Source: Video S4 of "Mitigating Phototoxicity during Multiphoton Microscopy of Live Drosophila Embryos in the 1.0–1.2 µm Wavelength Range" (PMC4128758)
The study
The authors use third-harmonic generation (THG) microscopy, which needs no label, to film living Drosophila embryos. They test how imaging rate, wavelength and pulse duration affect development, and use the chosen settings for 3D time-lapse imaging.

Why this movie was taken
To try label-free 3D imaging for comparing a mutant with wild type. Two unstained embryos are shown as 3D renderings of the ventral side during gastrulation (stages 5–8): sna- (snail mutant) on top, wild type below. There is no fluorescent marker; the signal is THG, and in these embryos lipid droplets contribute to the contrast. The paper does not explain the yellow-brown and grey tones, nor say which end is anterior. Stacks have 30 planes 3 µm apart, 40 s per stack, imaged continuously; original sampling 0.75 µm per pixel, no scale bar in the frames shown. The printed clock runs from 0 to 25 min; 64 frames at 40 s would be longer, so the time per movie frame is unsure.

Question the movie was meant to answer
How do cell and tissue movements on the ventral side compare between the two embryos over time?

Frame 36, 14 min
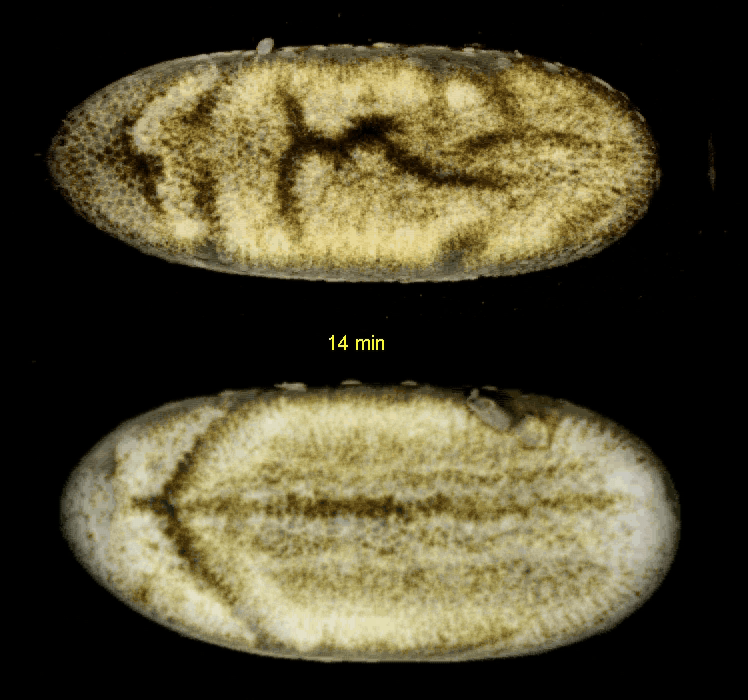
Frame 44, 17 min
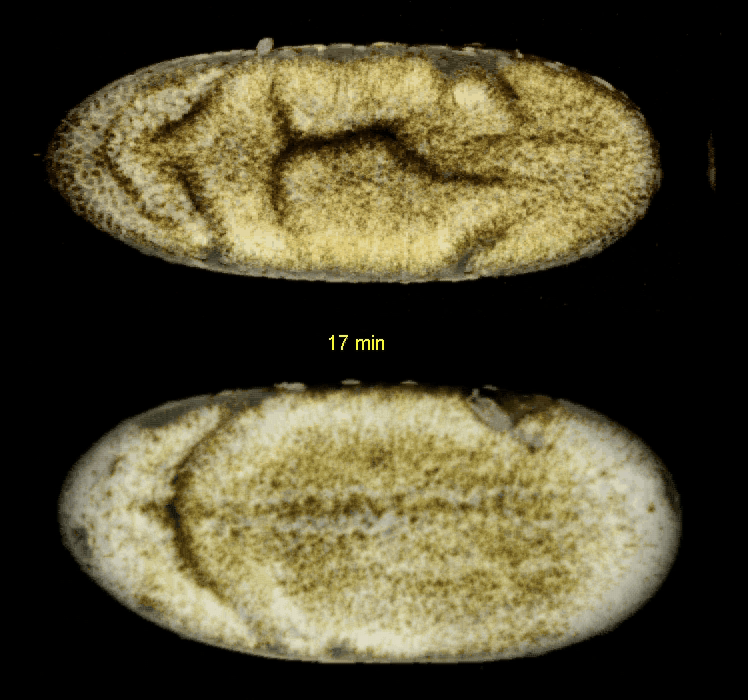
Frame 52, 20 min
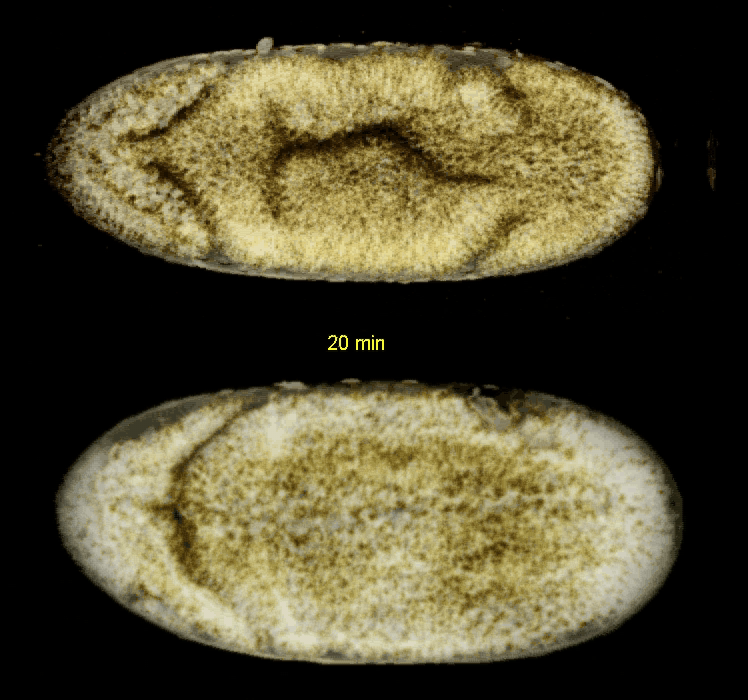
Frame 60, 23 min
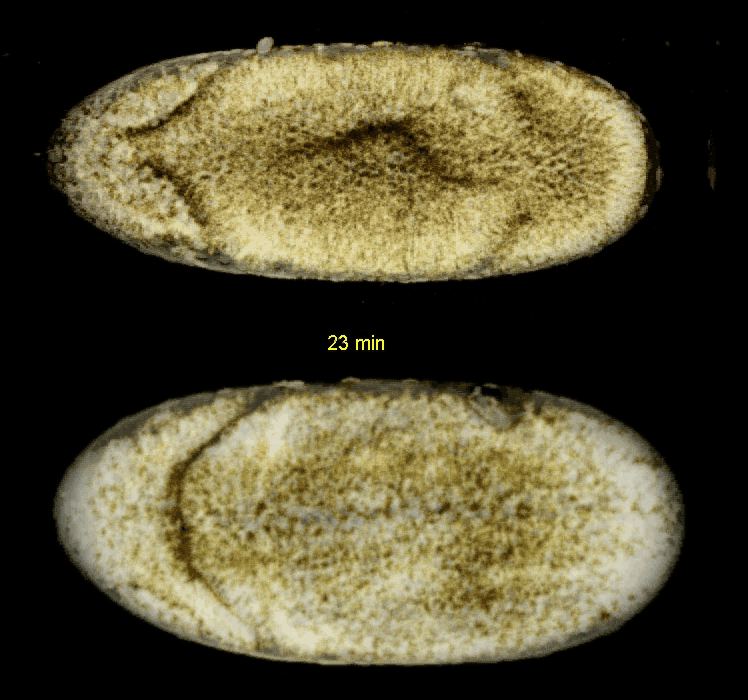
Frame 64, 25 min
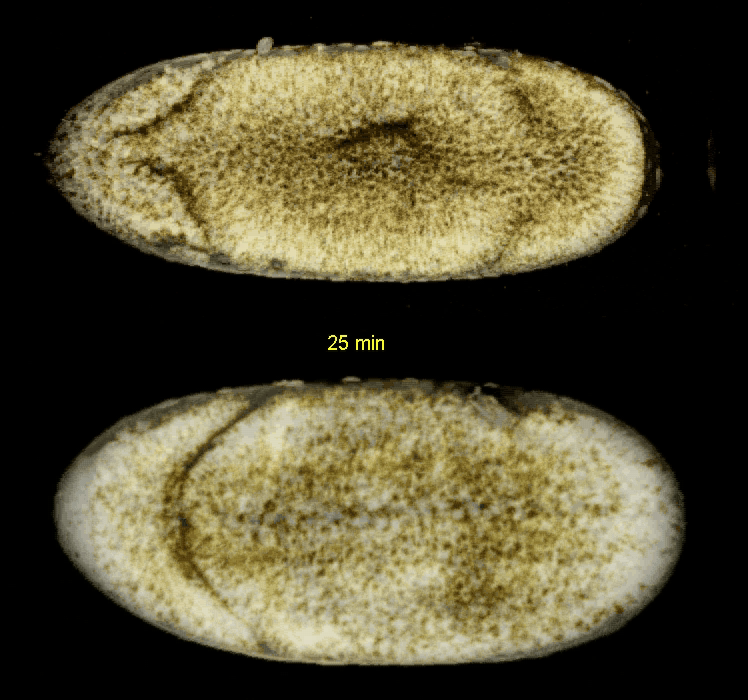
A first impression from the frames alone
The mutant cephalic furrow bends into an open V while the wild-type V rounds into an arc. Seen: the mutant's limbs start nearly transverse, their inner ends move headward and they never clearly join. The wild-type limbs join at the ventral furrow and later form a continuous rounded arc. Tissue behind them moves headward in the mutant and backward in wild type. Inference: retained midventral cells may block furrow continuity and push its ends forward, so the furrow acts as a visible strain gauge for axial flow. Local head folding and divisions are alternatives.

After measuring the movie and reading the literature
Snail mutant's head furrow bends into open V
In the one filmed fly embryo lacking Snail, the two arms of the groove behind the head never visibly meet on the belly and bend into an open V, and headward sliding of the belly surface between them accounts for part, but not all, of the bending.

What cannot be tested comes first: there is one mutant and one wild-type embryo, no label, no cut and no section through the gap. The shape change is measured; its cause is not.

During fly gastrulation the cephalic furrow forms on each side behind the head. In this wild type its limbs join at the ventral furrow. The first reader saw the limbs of a snail mutant bend into an open V and proposed that retained midventral cells push the ends forward.

The V is real in 2 of 2 mutant limbs. They lie within about 15 degrees of transverse at frame 32 and reach 63 and 41 degrees by frame 64, mostly between frames 36 and 48. The path between their tips is paler than the limbs in 9 of 9 frames, though from frame 48 it is hard to tell from background. The wild-type midline is crossed by a dark fold in 9 of 9 frames. Wild type is oblique from the start, joins near frames 28-32 and then rounds. The mutant is still open at the last frame, which speaks against delay; debris moves under 5 px, which speaks against drift.

A line carried from frame 32 by the measured flow alone becomes a V. It covers about three quarters of the lower tip's advance, but only half of the upper tip's. Transport is a major part, and limb extension or underestimated flow the rest. During bending the midventral strip moves about twice as fast as the flanks; before frame 36 it does not.

Headward motion starts at the furrow line at frames 19-23 and reaches tissue behind it only at 33-35. It was therefore not started by a trunk push. In frames 30-44 the gap is stretched while tissue converges at the anterior fold, which suits a pull. But motion also spreads forward from the furrow, tissue ahead is first compressed, and the stretch vanishes after frame 44. A pull from the head is thus only one candidate, beside local furrow behaviour and a later trunk push. Wild-type tissue also moves headward before frame 36, so the claimed contrast in direction is late and local.

The paper reports lost ventral furrowing and uncoordinated ventral movements; Fig 5C precedes the bending. The nearest paper opened, PMC12527943, removes the furrow and distorts the midline, but keeps the mesoderm normal. What remains new is the V and its flow in one snail embryo, and older micrographs I could not reach may show it.

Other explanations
(a) Push from behind by retained trunk cells. For: x230-260 moves -2.1 to -2.8 px/frame in f36-52, while the trunk extends both ways. Against: it moves 10 or more frames after tissue at the furrow, and the gap is stretched in f30-44. About 25% as main drive of the bend; a later contribution is likely and untested.
(b) Local behaviour at or just ahead of the furrow: onset at the furrow line, the 50 px shortfall at the upper tip, and pale rounded head cells from about f40, consistent with dividing cells. No divisions were counted. About 30% as main drive.
(c) Developmental delay: mutant furrow appears about 4-6 frames later, and wild type is also open before about f28. Against: still open at f64 (9 of 9 frames measured). Under 5%.
(d) Rendering, tilt or drift: debris moves under 5 px and both limbs bend relative to flanks. Under 5% for the V; tilt may explain some asymmetry.
(e) Embryo-to-embryo variation or photodamage of this one mutant: not testable with n = 1.
Blocked continuity: the open gap fits retained midventral cells, but equally loss of the ventral furrow that the wild-type limbs join. Untested.

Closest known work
Nearest opened: PMC12527943 (passages). The cephalic furrow starts laterally and spreads dorsally and ventrally; blocking it gives head-trunk buckling and a distorted ventral midline. Same: coupling of furrow, trunk flow and midline. Differs: furrow removed, mesoderm normal. Left as new: the open ventral V and its flow in a snail mutant, in one embryo.
PMC5843464 (passages): flow in wild type and 7 twist embryos, CF used as time landmark. Its flow-map figures were not viewed and may show related anterior flow.
PMC12527948 (passages): head-trunk boundary compressed, CF absorbs it. Differs: CF mutants; here the ventral gap is stretched in f30-44 (about zero or slightly negative later).
PMC4846315 (passages): sna twi embryos; lateral cells still move ventrally; CF initiation a time marker. No ventral CF shape.
PMC9262390 (passages): Snail dsRNA disturbs head mitotic domains and division orientation; dorsal head.
PMC4636290 and PMC11081494, passages: twist axis extension; the furrow-deformed zone (cells stretch behind the CF) is excluded.
PMC2758545 and PMC5264015, passages: nothing on CF shape. Desprat 2008, cited there on anterior midgut, not read.
Ten searches of open-access titles and abstracts found no description of the V; older snail/twist electron-microscopy papers were not reachable and may show it.

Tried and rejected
Wild-type 'mid' flow first centred at y565; that embryo is tilted and its ventral midline is at y about 505, so those figures were discarded and remeasured at y490-530. Onset with search from f8 gave f13-16 at x120-200, reflecting an early weak headward motion of the whole head; repeated from f18, which is the version used, so the choice matters for x<190. An earlier reading that motion starts ahead of the furrow was narrowed to 'at the furrow line', and the pull probability lowered. A first tracking script gave no output. Wild-type debris and clock-label templates lost correlation and were not used; wild-type drift is therefore not independently measured. S3 cannot show the ventral furrow over time.

